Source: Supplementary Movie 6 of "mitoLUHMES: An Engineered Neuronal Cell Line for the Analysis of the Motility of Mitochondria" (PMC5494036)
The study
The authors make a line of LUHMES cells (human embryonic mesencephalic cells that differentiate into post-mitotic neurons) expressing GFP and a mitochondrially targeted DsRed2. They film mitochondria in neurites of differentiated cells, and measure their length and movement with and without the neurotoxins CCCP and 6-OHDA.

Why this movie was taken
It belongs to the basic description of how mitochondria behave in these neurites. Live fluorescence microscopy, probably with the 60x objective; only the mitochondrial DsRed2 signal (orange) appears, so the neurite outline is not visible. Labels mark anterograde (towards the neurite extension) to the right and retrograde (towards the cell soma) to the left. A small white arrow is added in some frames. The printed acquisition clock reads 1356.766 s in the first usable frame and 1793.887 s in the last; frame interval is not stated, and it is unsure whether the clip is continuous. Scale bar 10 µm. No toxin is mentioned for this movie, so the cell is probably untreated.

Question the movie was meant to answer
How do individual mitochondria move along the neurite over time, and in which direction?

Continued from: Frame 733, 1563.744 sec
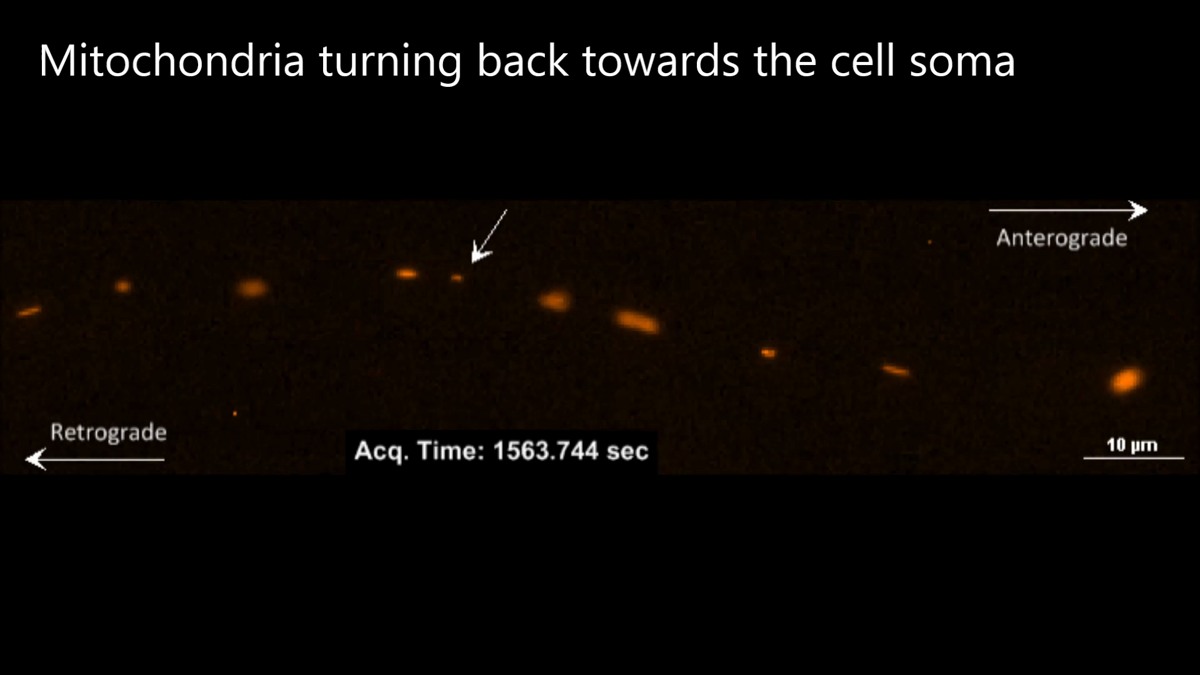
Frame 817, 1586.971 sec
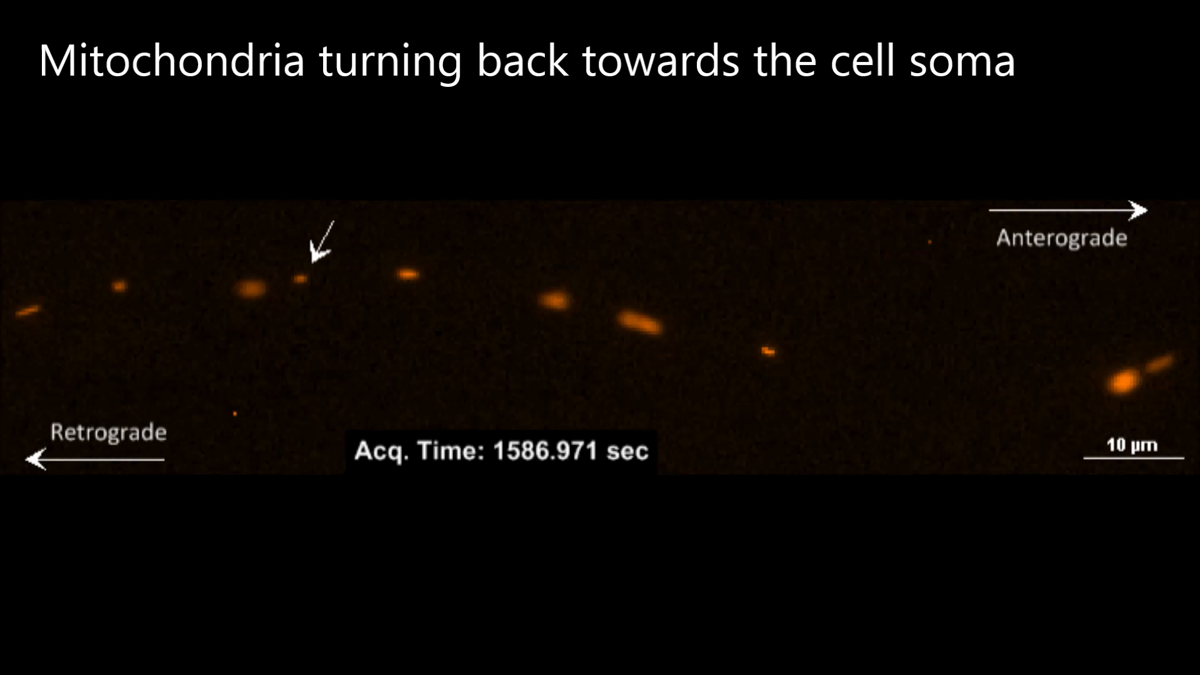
The marked mitochondrion briefly turns back outward before completing its pass of the fourth resident, so its return to the soma is not one uninterrupted dynein run. It closes on the resident by nearly 2 µm by 1567.7 s, retreats almost as far anterograde by 1571 s, then reverses again. Probably kinesin engaged or a tether recoiled, and dynein then regained control; in reconstituted Miro1-TRAK complexes the two motors take turns instead of pulling against each other [PMC10011603]. It slips past between about 1575 and 1580 s and accelerates from roughly 0.7 to 1.3 µm/s once clear, ending about 5 µm short of the third resident. The fourth resident keeps its shape and place, again favouring side-by-side passage over lasting fusion.

The anterograde mitochondrion meanwhile crosses the sparse distal stretch, covering about 26 µm. It slows from 1.6 to 0.7 µm/s or less in open territory, so crowding by other mitochondria cannot explain every slowdown; motor number or unseen cargo may matter. It recovers to about 1.4 µm/s, overlaps the large distal mitochondrion near 1583 s and emerges beyond it.

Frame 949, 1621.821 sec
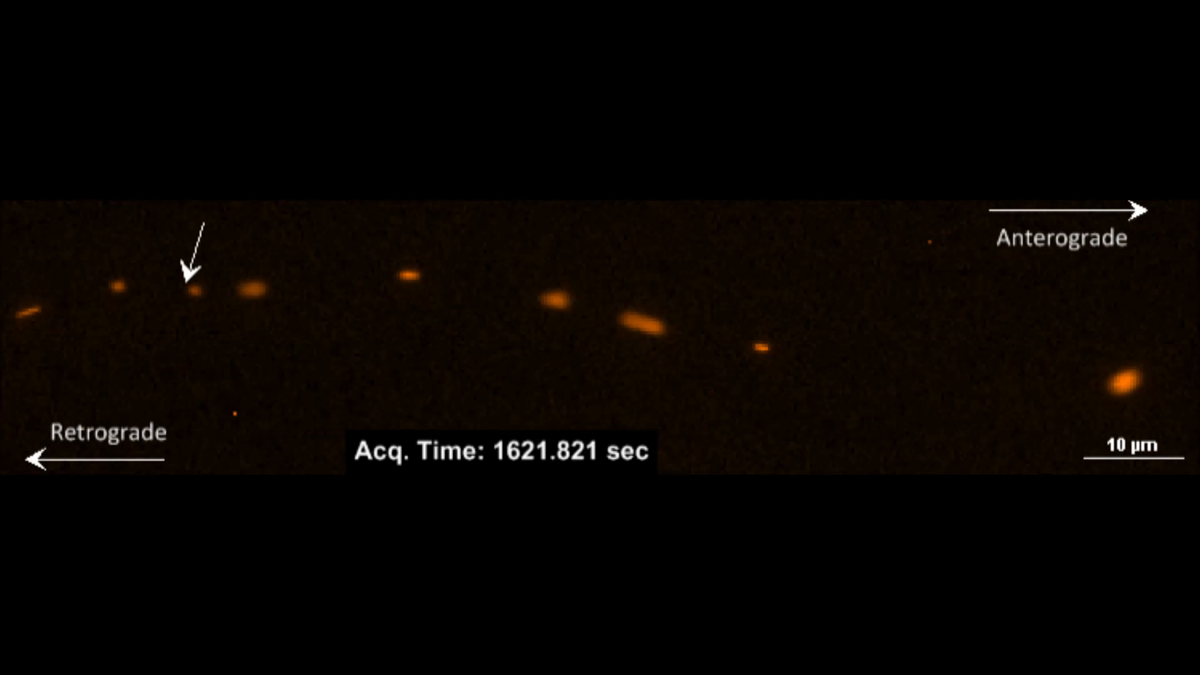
The marked mitochondrion's return to the soma breaks off in another clear reversal: dynein-type transport carries it past the third resident, stalls, and gives way to a short outward run. It overlaps the resident near 1592 s and emerges somaward by 1599 s, covering about 13 µm at roughly 1-1.2 µm/s. The resident keeps its shape, again favouring a pass. The traveller then holds still for at least 11 s, about 5 µm short of the second resident, so contact with that organelle did not stop it. Between about 1610 and 1613 s it steps some 2.5 µm anterograde at roughly 1 µm/s, then pauses again. Probably dynein lost engagement, something held the organelle, and kinesin then gained the upper hand. A local calcium signal acting through Miro has been proposed to halt mitochondria, but reconstituted kinesin transport of Miro1-TRAK ignores calcium, while the anchor syntaphilin stalls both motors [PMC10011603]; neither is measured here.

The anterograde mitochondrion is out of view by 1592 s, evidently continuing distally. The small resident before the sparse distal stretch slips somaward by about 0.7 µm around 1600 s and stays there, suggesting a slight shift in its tether.

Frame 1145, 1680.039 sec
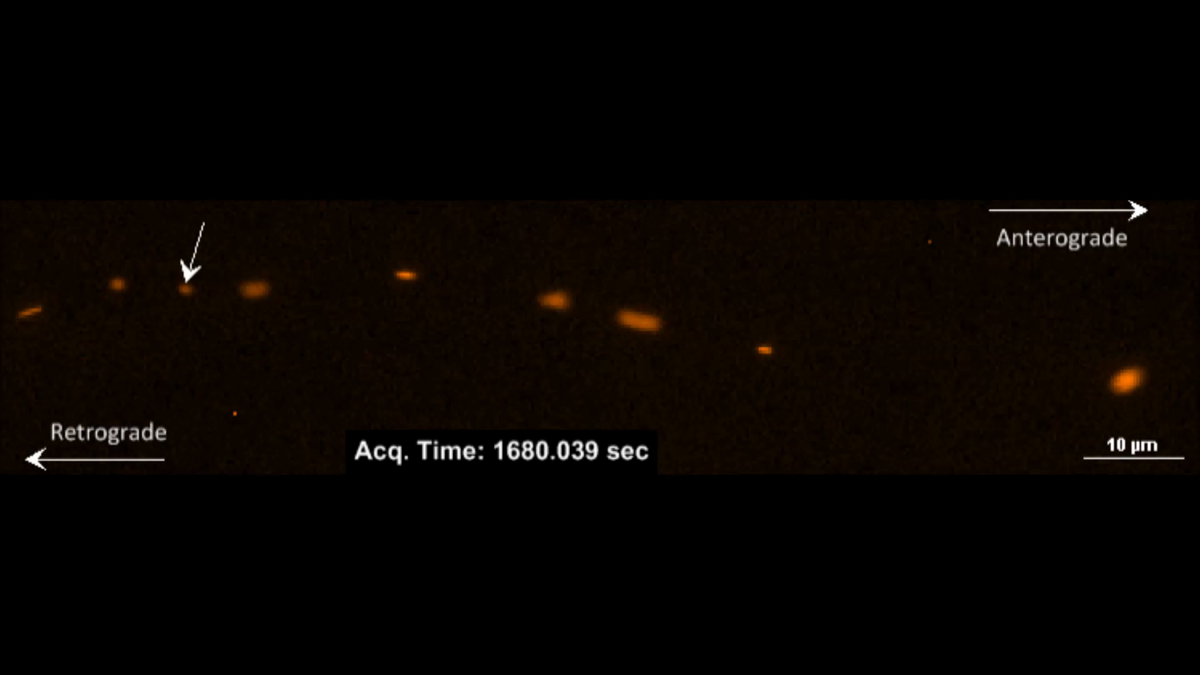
The marked mitochondrion stops making long runs and shuttles over a short stretch of neurite, so the outward move I described did not become sustained anterograde transport. It creeps about 1 µm further distally by 1635 s, stays there until at least 1649 s, then slips somaward by about 1.4 µm by 1662 s. It drifts roughly another half micrometre somaward by 1670 s, recoils by as much, and returns. It averages only about 0.1 µm/s in each phase, far below its earlier runs. Probably neither motor team keeps hold for long, or a loose tether limits the travel; brief faster steps between pauses would give the same average. It ends roughly midway between the second and third residents, so contact with either is not what holds it.

The fourth resident wobbles back and forth by up to about 0.9 µm without going anywhere, as expected of an elastically tethered organelle. Its neighbours stay nearly fixed, and no other mitochondrion crosses, leaving the neurite in a quiet spell.

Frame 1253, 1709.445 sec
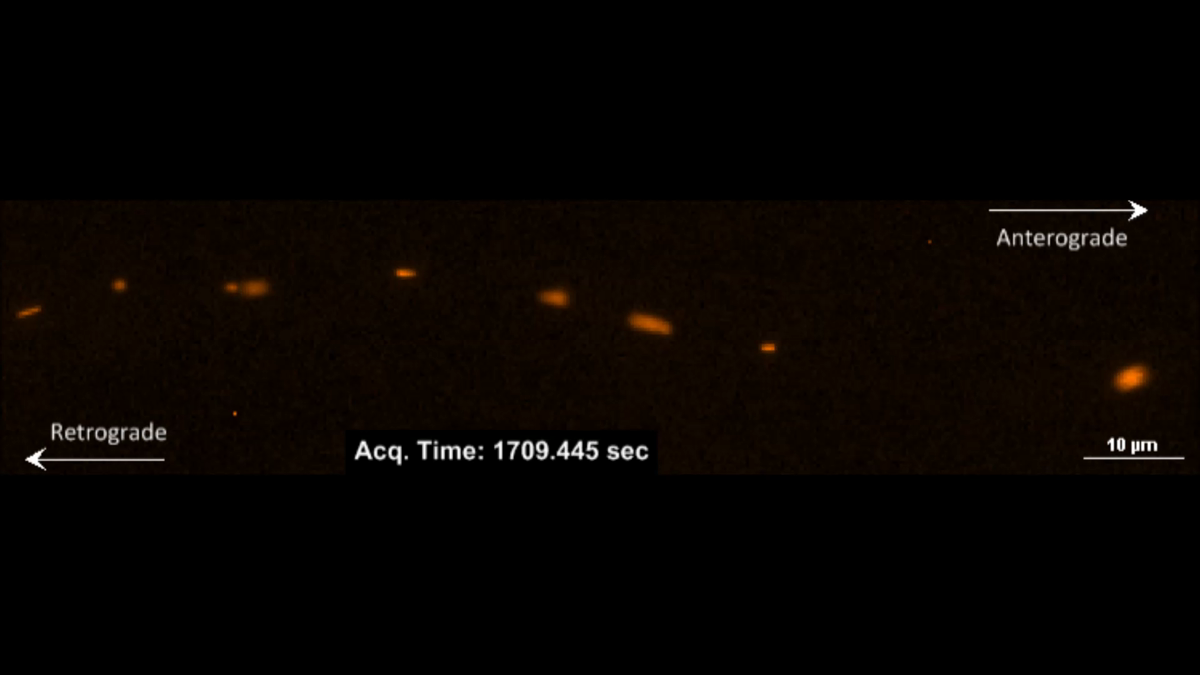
The marked mitochondrion escapes its short-range shuttling and heads outward again, so a fixed loose tether no longer explains its earlier confinement well, unless that tether has let go. It advances about 4.5 µm toward the third resident, creeping at roughly 0.05-0.2 µm/s until 1704 s and then moving at nearly 0.4 µm/s. This resembles its slow phase more than its earlier 1 µm/s runs. Kinesin probably engages only intermittently, or works against dynein or residual drag, before gaining a better hold. By 1709 s the traveller almost touches the resident's somaward end, yet the two remain distinguishable, so neither passage nor fusion is established.

The elongated mid-neurite mitochondrion also creeps about 1 µm distally, while the fifth resident beside it barely moves. That argues for slippage of its own anchor or local stretching of the neurite rather than drift of the whole process. The small neighbour beyond it shifts distally by up to about 1 µm, then partly recoils, as a tethered organelle would.

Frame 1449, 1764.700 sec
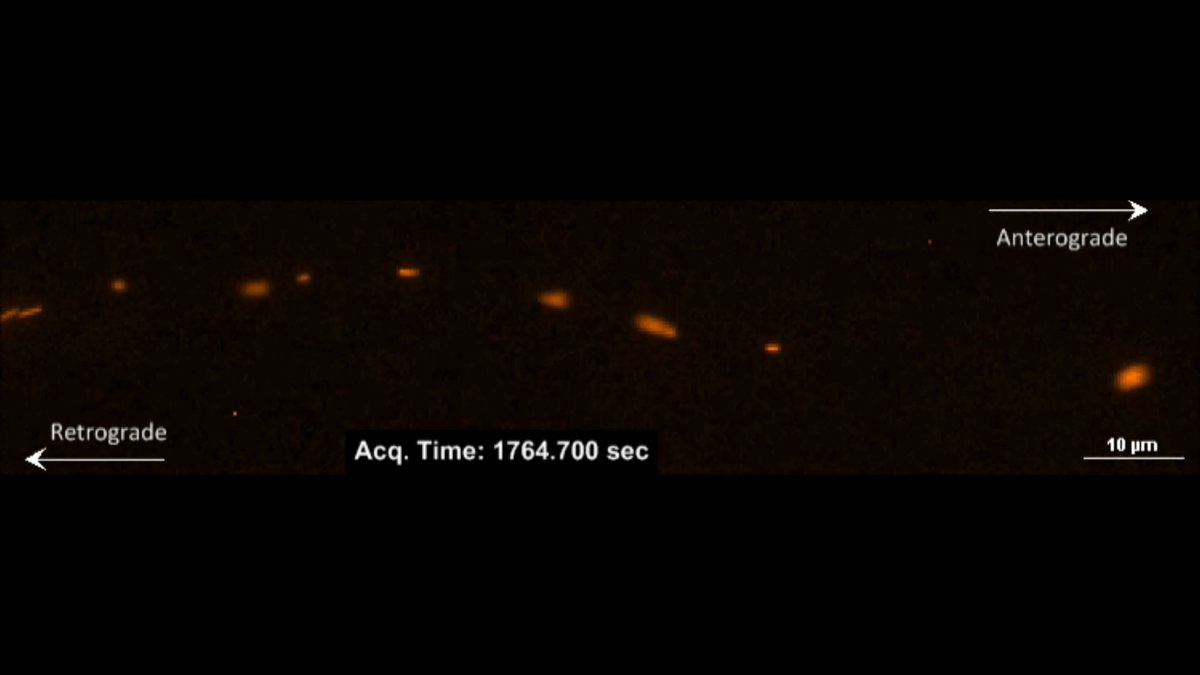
The marked mitochondrion squeezes outward past the third resident, making slow anterograde progress broken by an abrupt snap back. The better motor grip I suggested did not last: it advances only about 0.5 µm by 1718 s. It then crosses the resident at roughly 0.2 µm/s and protrudes distally by 1737 s. Near 1741 s it jumps back almost 2 µm within about a second, onto the middle of the resident, regains half of that within two seconds, and hangs over its distal end until about 1752 s. It then moves outward again at about 0.3 µm/s, ending nearly 5 µm beyond it. A jump so much faster than the approach, with a partial rebound, looks like recoil of a stretched attachment between the two, or a brief dynein burst; slow progress on both sides suggests contact is not the only brake on kinesin.

The traveller stays a sharper spot within the resident's softer outline and emerges compact, favouring passage at a different depth over lasting fusion; brief contact remains possible.

At the soma end, another small mitochondrion enters between 1755 and 1765 s and reaches the resident rod end to end, so supply from the proximal side resumes after the quiet spell.

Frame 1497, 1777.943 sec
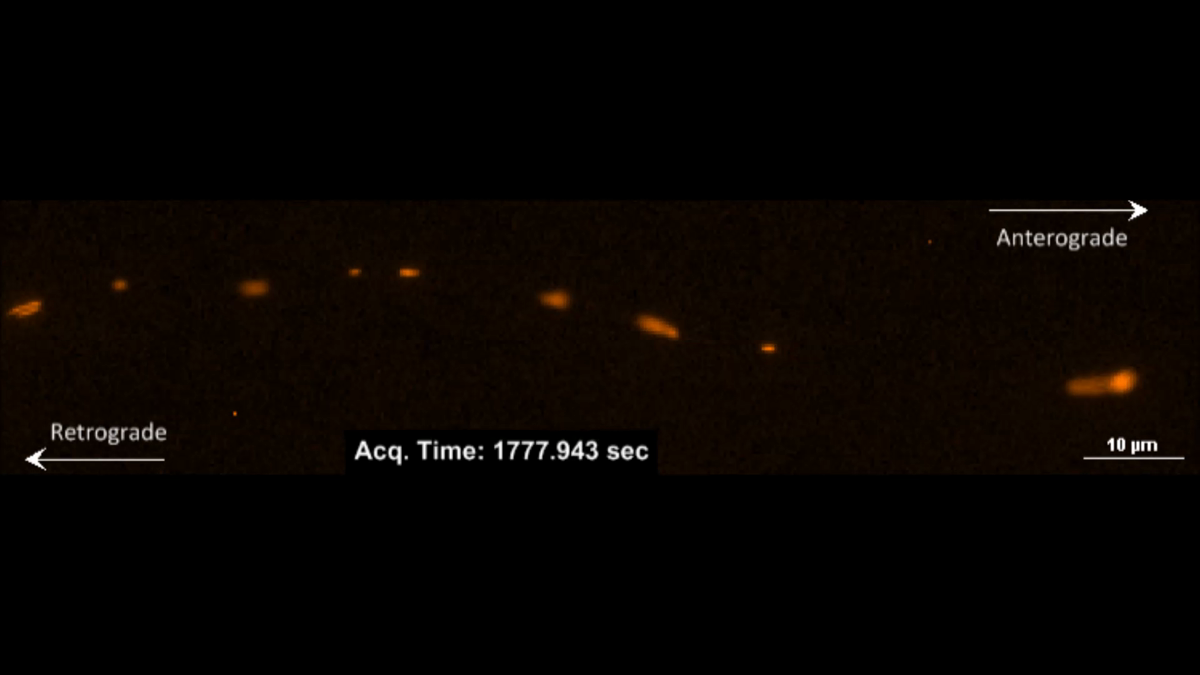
A mitochondrion now comes back from the distal neurite, showing that the far end returns organelles toward the soma as well as receiving them. The dim rod, about 4 µm long, enters by 1769 s and runs retrograde at roughly 1.2-2 µm/s. It overlaps the large distal resident at 1773 s and protrudes from its somaward side by 1775 s, then nearly stops relative to it. Dynein probably drives the run and meets a brake at contact. The contrast between dim rod and bright resident favours overlap over complete mixing of matrix contents. The resident shifts somaward by nearly 1 µm, partly before they overlap, so the newcomer's drag cannot explain all of it.

The marked mitochondrion continues about 5 µm anterograde, accelerating unevenly from 0.15 to 0.7 µm/s and stopping short of the fourth resident, as if kinesin is intermittently regaining its hold. At the soma end, the newcomer and resident rod, earlier end to end, come to lie side by side yet remain resolvable, favouring passage over fusion.

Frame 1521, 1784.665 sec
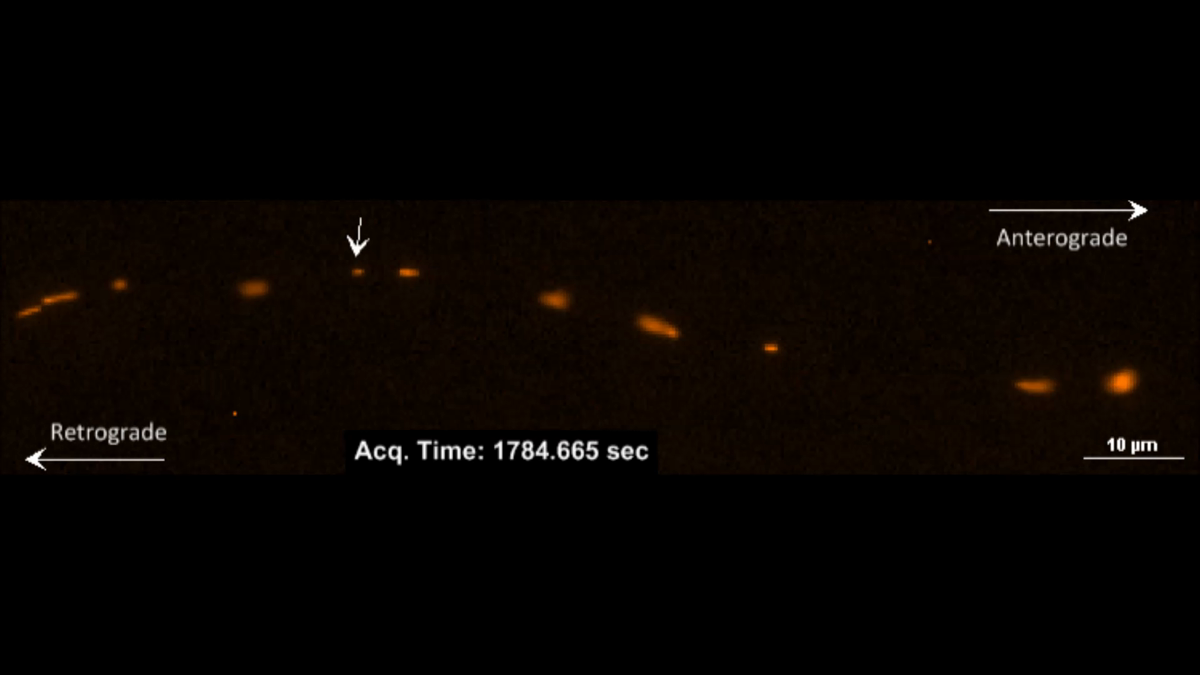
The retrograde mitochondrion breaks clear of the large distal resident, so their overlap was a pass and not lasting fusion: the resident is left compact, bright and in place. The dim rod slows from about 0.9 to below 0.2 µm/s as a gap opens, creeps until 1783 s while about 2 µm clear, then jumps over 3 µm somaward at nearly 2 µm/s. Contact alone, which I suggested as the brake, therefore cannot explain the whole delay; probably residual tethering or opposing kinesin held it until dynein prevailed.

At the soma end, the newcomer slides past the resident rod and advances almost 4 µm anterograde, averaging 0.5-0.6 µm/s. The two now lie end to end in the opposite order, confirming another side-by-side passage.

The marked mitochondrion nearly halts, gaining only about 0.3 µm and staying roughly 4 µm short of the fourth resident. Its recovered outward motion has lapsed into another pause, again without touching a neighbour.

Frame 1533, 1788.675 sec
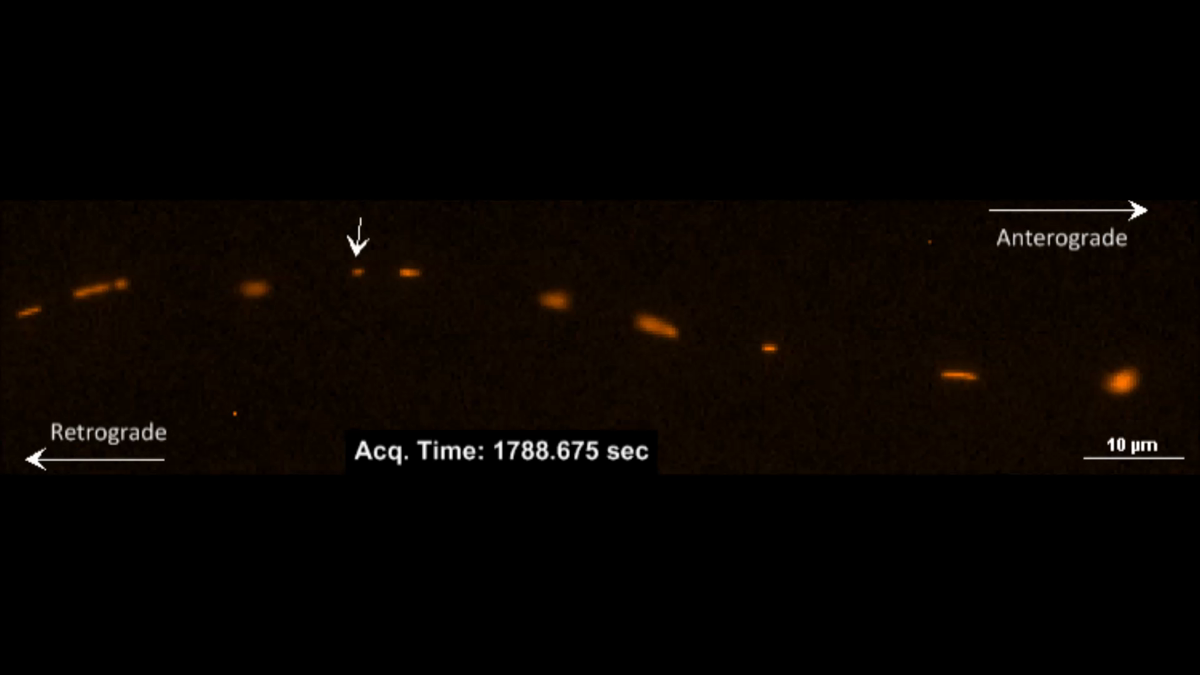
Dynein-type transport now carries the dim rod through the sparse distal stretch as a sustained retrograde run, so the jump that ended its delay was a real release. It covers about 7.5 µm somaward in 4 s, mostly at 2-2.5 µm/s with one slower second near 1 µm/s. No labelled mitochondrion lies nearby at that dip, so its cause is probably within the motor team or track, or an unlabelled obstacle. The rod keeps its length, about 3.5 µm, so it travels as one body without obvious stretching; its sharper outline probably means it came into focus.

At the soma end, the newcomer runs anterograde by about 3 µm, averaging 0.8 µm/s, leaving the resident rod behind with a clear gap and reaching the second resident end to end. Whether it will pass or fuse cannot yet be judged.

The marked mitochondrion stays paused, still about 4 µm short of the fourth resident. With neighbours running both ways, its halt is local to that organelle, not a neurite-wide failure of motors or ATP supply.

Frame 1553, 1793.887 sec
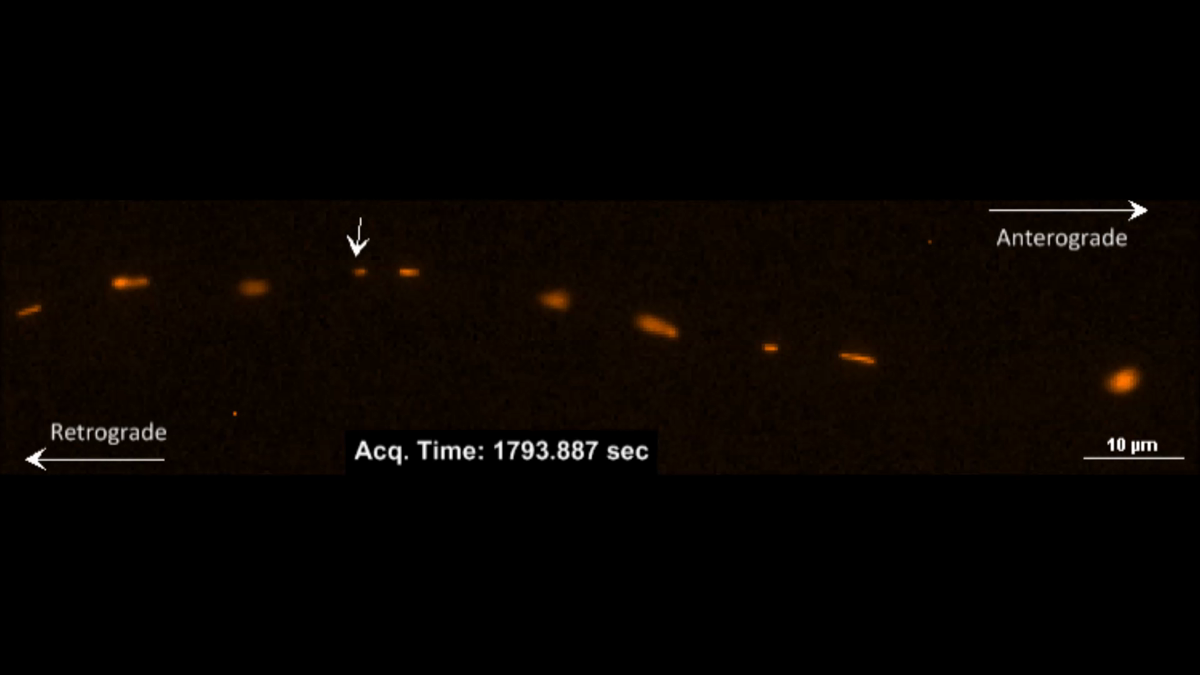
Dynein-type transport keeps carrying the dim rod somaward as the record closes. It covers about 10 µm, starting near 3 µm/s, dropping to roughly 0.5 µm/s around 1791 s, then regaining 2-2.5 µm/s. The dip again comes with no labelled mitochondrion nearby, supporting a cause in the motors, the track or an unlabelled obstacle. The rod ends about 6 µm short of the small distal resident.

At the soma end, the newcomer's end-to-end contact becomes another overlap: it advances about 4 µm at roughly 0.7 µm/s and protrudes from the second resident's distal side. The resident persists as a bright spot in place, favouring passage over fusion, though they have not separated.

The marked mitochondrion only wobbles, slipping somaward by about half a micrometre and returning. It is probably still held by a compliant tether or balanced motors, so this is no further reversal. Its journey shows direction to be repeatedly renegotiated by individual organelles among largely anchored residents.

